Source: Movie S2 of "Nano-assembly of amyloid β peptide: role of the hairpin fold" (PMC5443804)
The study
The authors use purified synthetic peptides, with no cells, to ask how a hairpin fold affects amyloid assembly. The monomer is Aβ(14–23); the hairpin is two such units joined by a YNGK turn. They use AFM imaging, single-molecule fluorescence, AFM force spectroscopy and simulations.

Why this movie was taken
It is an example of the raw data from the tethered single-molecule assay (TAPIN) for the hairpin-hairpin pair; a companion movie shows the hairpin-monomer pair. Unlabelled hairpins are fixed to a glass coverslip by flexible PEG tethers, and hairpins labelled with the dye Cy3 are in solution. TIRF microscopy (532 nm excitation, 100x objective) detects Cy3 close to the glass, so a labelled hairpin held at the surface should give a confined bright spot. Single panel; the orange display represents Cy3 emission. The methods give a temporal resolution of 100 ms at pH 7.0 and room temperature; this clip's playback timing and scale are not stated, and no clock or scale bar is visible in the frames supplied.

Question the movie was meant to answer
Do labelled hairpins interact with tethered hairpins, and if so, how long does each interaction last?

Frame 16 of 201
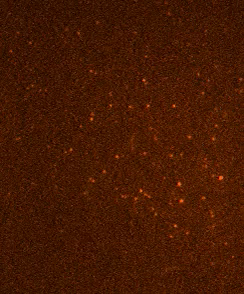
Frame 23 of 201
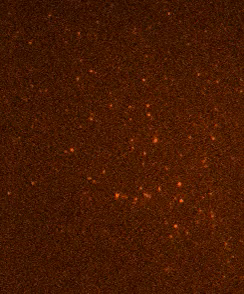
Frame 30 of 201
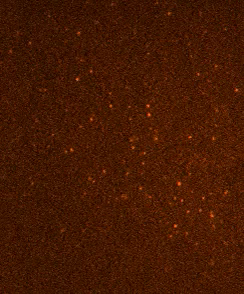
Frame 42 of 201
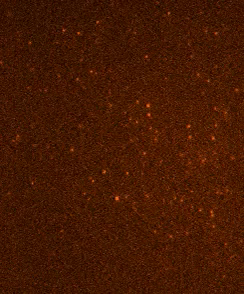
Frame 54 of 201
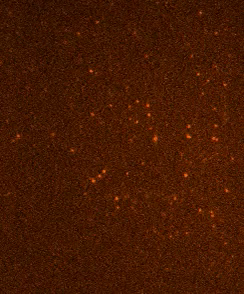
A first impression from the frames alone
The elongated patch is not unique: several other fixed sites glow diffusely and flicker. Seen in frames: a weaker diffuse signal recurs left of the elongated patch (12, 16, 30, 69, 86, 89, 103, 126, 138). Another recurs near the left edge (1, 41, 54, 81, 98, 144, 172). A smeared site below centre is visible at 69, 75, 81, 86 and more weakly at 97. The notes treat only the main patch. Inference: the surface may have two classes of capture, compact steady complexes and loose flickering sites. The loose sites could be weakly held peptide exchanging within an exposure, dense tether clusters, or small aggregates. Counting their flashes as hairpin pairs would bias the dwell times toward short values.

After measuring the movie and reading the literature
Several glowing surface patches: grouped spots plus haze
Besides one obvious elongated patch, three other fixed places on the glass look smeared because two or three ordinary spots sit close together, at two of them over a nearly steady haze, and their flashes are not shorter than elsewhere.

Two needed tests could not be run: no movie without tethered peptide is supplied, and frame time is unknown. So what makes the haze, and whether it depends on peptide, is untested.

The assay reads each captured Cy3-hairpin as a compact spot, so places that glow broadly matter. The first reader said the elongated patch is not unique and that loose, flickering sites might shorten lifetimes. The sites are real; the loose-class reading is not supported.

After compact spots were removed, broad positive peaks outnumbered negative ones 511 to 24, and 3 of 3 named sites plus the patch ranked in the top ten. Mean Z was 2.69, 2.37 and 1.55 at left, edge and below, against at most 1.55 at 30 compact controls; the last site is marginal. Wide detections concentrate at six sites, 276 of 600, so these places do differ from the rest.

Averaging explains most of the smear. All 3 named sites resolve into two or three spots, and with haze allowed their widths fall in or near the compact range. Haze is needed at left and edge, not below. The patch is different: two of its components stay 1.8-1.95 pixels wide. Simulated groups of three blinking spots plus steady haze match the left and edge sites; groups without haze do not.

The glow does not flicker more than compact controls and does not fade. Widths prefer two Gaussians statistically, but with means of 0.93 and 1.11 pixels, a tail and not two classes.

The predicted dwell bias is absent. Fifteen positions in the six broad sites gave 122 events, mean 9.14 frames, median 4, 17% lasting one frame; 290 other positions gave 1,236 events, mean 9.07, median 3, 26%. A distribution test gave p = 0.035, toward longer, not shorter, dwells; a rank test gave 0.064. Broad sites had twice the events per position. This assays the compact members; the haze itself has no dwell. These are automated dwells, not the authors' chosen events.

S1 has similar fixed sites. S3, with covalently attached dye, also has fixed broad residue, though its background is uneven; this weakens any need for exchange.

The paper circles confined areas and plots no extended sites. The nearest opened papers are uneven PEG-SVA passivation (PMC12933383) and stationary fluorescent hotspots (PMC7806905). What remains new is this one instance, with the patch core unexplained.

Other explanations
1. Loose capture class with short, flickering stays (first reader): about 0.07. For: broad residue real, wide detections concentrate at six sites; a two-Gaussian width model beats one by BIC (-4732 against -3048). Against: its means are 0.93 and 1.11 px, a tail and not a separate mode; haze not more variable than compact controls; dwells not shorter. Exchange far faster than an exposure would look steady and is not excluded.
2. Local deposit or small aggregate as source of the haze: about 0.45. For: fixed, no decay, broad patch core; S3 has fixed broad residue with covalently attached dye (background uneven). Against: 20 min pre-bleach argues against dirt already fluorescent; no direct test.
3. Dense tether patch as source of the haze: about 0.35. For: Fig. S3 shows crowding follows tether ratio; more events per position. Against: spots are not clustered across the field (0.25 against null 0.33, 95% range 0.26-0.41).
4. Noise or compression: under 0.03 (511 against 24 peaks).
5. Mobile molecule smeared within the exposure: about 0.05 as the regular cause; an always-present one gave SD 1.76. Single frames such as 12 and 16 remain open.
Items 2 and 3 are causes of the haze and can be true together with the best explanation.

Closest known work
PMC12933383 (opened), nearest: PEG-SVA coating can be unevenly passivated, and a labelled receptor fragment adsorbed, aggregated and raised background. Same: coating chemistry, local fluorescent adsorption. Differs: other protein, no comparison of dwells between broad and compact sites.
PMC7806905 (opened): stationary fluorescent objects could be mistaken for binding hotspots and added fast processes to dwell times. Same: the first reader's worry. Differs: ATP and myosin; no short-dwell excess here.
PMC9183235 (opened): models nonspecific binding in TIRF colocalization as spatially uniform; differs in having no fixed broad sites.
PMC10419274 (opened): fluorescent clumps on PEG-blocked stained cells; weak match.
PMC6760159 (not opened, abstract): overlapping emitters blend in raw images.
Left as new: only this instance in an amyloid-hairpin assay, with dwells measured as not shorter at six broad sites.

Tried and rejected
A slow width fit returned nothing; the replacement template fit favours compact peaks, so a broad-scale detector was added. Dwells without hysteresis had about 50% single-frame runs, probably chatter, and were redone. Pure clusters of 12 or 6 blinking spots gave too much variance, and 3 bright spots alone too little residue. Whole-field clustering showed no excess. Low memory of the glow first looked like fast flicker, but compact controls give the same. Spots sharing background or overlap make the trace correlations approximate. Broad sites were partly chosen from detector output, so their Z values are selected. The colour map was summed over channels and treated as monotonic. Dwells stay in frames.

